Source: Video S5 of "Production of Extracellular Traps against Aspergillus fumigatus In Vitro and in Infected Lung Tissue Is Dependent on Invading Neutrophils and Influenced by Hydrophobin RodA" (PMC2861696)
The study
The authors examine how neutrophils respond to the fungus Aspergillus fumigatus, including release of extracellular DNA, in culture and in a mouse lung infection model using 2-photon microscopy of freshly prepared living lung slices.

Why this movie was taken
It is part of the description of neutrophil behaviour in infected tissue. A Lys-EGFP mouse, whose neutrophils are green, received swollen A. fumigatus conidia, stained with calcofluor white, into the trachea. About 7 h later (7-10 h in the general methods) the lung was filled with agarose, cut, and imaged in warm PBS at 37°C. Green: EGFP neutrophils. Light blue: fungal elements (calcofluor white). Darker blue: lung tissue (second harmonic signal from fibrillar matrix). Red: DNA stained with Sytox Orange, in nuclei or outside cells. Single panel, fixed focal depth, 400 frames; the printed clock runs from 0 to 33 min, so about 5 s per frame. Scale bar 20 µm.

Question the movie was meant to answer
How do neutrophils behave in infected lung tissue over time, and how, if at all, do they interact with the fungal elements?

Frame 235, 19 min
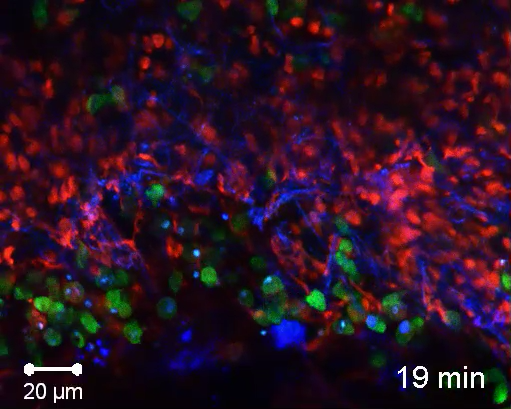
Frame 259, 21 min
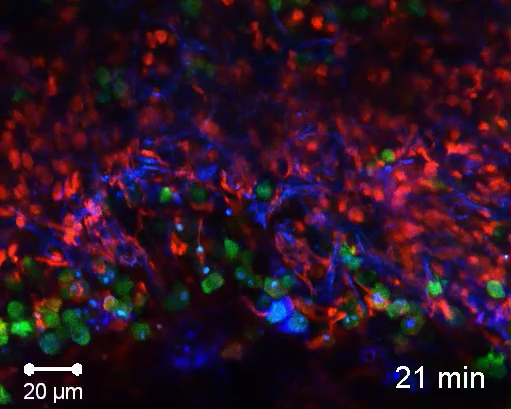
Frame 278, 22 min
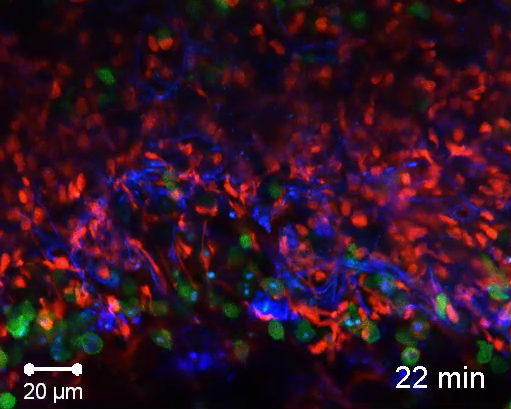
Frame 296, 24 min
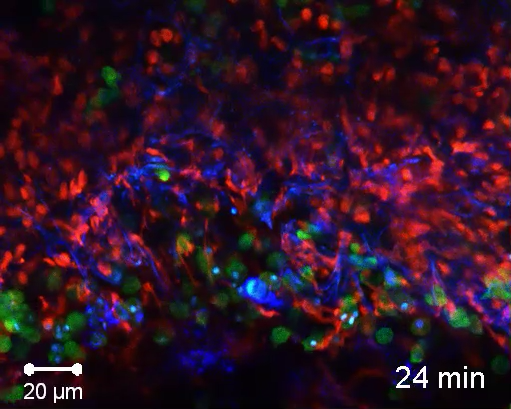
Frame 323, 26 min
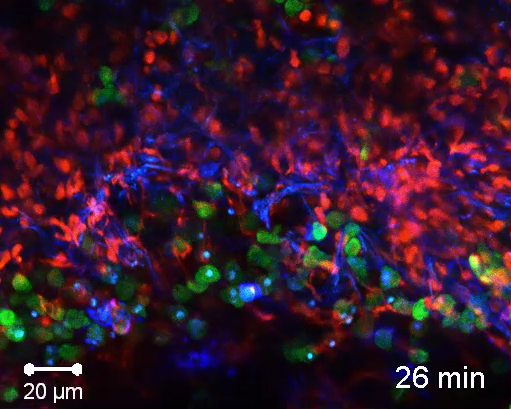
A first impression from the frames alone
A fungal aggregate larger than a neutrophil is shifted toward the tissue and compacts into a rounded body. Seen: the clump is broad and irregular at 17-19 min. EGFP cells overlap it at 20-21 min. By 24-27 min its visible mass lies roughly 15-20 µm closer to the neutrophil-rich tissue (my estimate from the scale bar) and has become a smaller, round, very bright body. The collagen arch does not make the same move; stained nuclei drift by less and in a different direction. The notes treat the splitting, shrinkage and local shifts as separate events, but across the whole movie they form one directed displacement. Inference: several neutrophils may pull or push together on an aggregate too large to ingest, stripping and packing it. This would be collective handling, distinct from phagocytosis. A tilted aggregate crossing a drifting focal plane could mimic it.

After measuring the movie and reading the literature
One fungal clump slides among gathering neutrophils
In an infected mouse lung slice, one clump of fungus slid about 18 µm in four minutes while neutrophils (a kind of white blood cell) lay against it, but another clump they touched stayed put, so the film shows the move but not that the cells caused it.

First, what speaks against the idea. Whether neutrophils cause the move cannot be tested here: there is one focal plane, no depleted movie and no marker for other phagocytes. The available comparison is unfavourable: a second conidial cluster, also touched by neutrophils, keeps its place from frame 251 to 341. The clump also shifts 5-6 µm in frames 181-205 with no green cell on it, and its main move starts about 1.5 min after contact rises. My earlier reading, that it lies still until touched, does not hold.

What is seen: of four large blue bodies followed, one makes the main move. Corrected for tissue drift it goes 17.9 µm up and left between frames 252 and 300, about 4.5 µm/min, and then nearly stops; brightness thresholds do not matter. Tissue moves 1.5-3 µm, and an uncontacted blue mass about 1-2.5 µm. In frames matched for collagen texture the clump still differs by 20 µm. Together with the stationary left cluster, this argues strongly that the main move is no general shift of image or focus. The earlier 3.8 µm step (234-252) is less safe: the left cluster rises about 9 µm in the same minutes while fading and reappearing, which suggests a shared focal change.

Neutrophils are on and beside the clump during the move, and it ends among them. Hauling is the best account at about 50%. A crawling phagocyte filled with conidia (25%) and a deep or tilted mass crossed by the focal plane (20%) remain. That several cells cooperate is not shown.

The first reader's 'compaction' is not established. A round unit is already inside the mass at 286-290; its dark tail then fades as a bright unit appears, while a nearby strand loses sharpness. Loss from the plane or splitting would look the same. Stripping is unproven: one cell leaves with a conidium-sized spot of unknown origin. The change to cyan matches the paper's colour for internalised fungus, but red rises too.

The source paper, the nearest work opened, already reports neutrophils carrying a hypha too big to engulf (Video S6, Fig 5D) and fragments in culture (Video S10). I saw one event in each and none in Video S4. Figures 3, 4, 5 and 6 were viewed; none plots this clump, and the depleted lung is a still. What remains new is small: one unremarked candidate with a clump in place of a hypha.

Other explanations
1) The blue mass is itself a crawling phagocyte loaded with stained conidia (for example an alveolar macrophage with little EGFP), about 25%. For: 8-12 µm across; lobed, then elongated (eccentricity 0.94), then rounded; it shifts 5-6 µm at 181-205 without contact. Against: it loses a tail and its size changes twofold. No marker decides.
2) Tilted or deep mass crossed by a drifting plane, about 20% for the displacement. For: left cluster and clump shift upward together at 233-251 and the collagen pattern changes at 259-308. Against: focus-matched pairs and the left cluster holding still while this clump goes a further 17.9 µm. For the apparent compaction alone this rival is the likeliest, about 60%.
3) Tissue drift, flow or local margin movement: about 5%.
4) Engulfment or wrapping as the meaning of dark blue turning cyan: fits the paper's colour key, but red rises as well, so spill-over of a bright stain or DNA stain is equally possible. Not decided.

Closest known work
PMC2861696 (source; opened): nearest. Same slices, stain and behaviour; its target is a hypha or fragment. What is left as new is only one unremarked candidate with a rounded clump.
PMC7184738 (opened by keyword): neutrophils swarm on patterned fungal clusters larger than a cell; clusters are fixed, no transport in the passages returned.
PMC5261818 (opened by keyword): neutrophil-hypha contact and evasive branching; no passage on neutrophils moving hyphae.
PMC6746390 (abstract only): conidia passed from neutrophils to macrophages in zebrafish.
PMC12256248 (abstract only): swarming on Candida hyphae.
The source's '2-D phagocytosis' reference was not found, and the id tried from memory was not in the collection.

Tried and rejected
Onset of movement at first contact, which I first believed: withdrawn, because the clump also shifts before contact, the early step coincides with a shift of a second cluster, and the main move lags contact by about 1.5 min. Tissue drift as the cause. Whole-image focal drift as the cause of the main move. The match of frame 289 to frame 212 as focus proof: dropped, since the left cluster differs by about 9 µm between those times. Repeated frames (none). Colour change as proof of ingestion. Brightness as volume: not used, blue is near the ceiling.

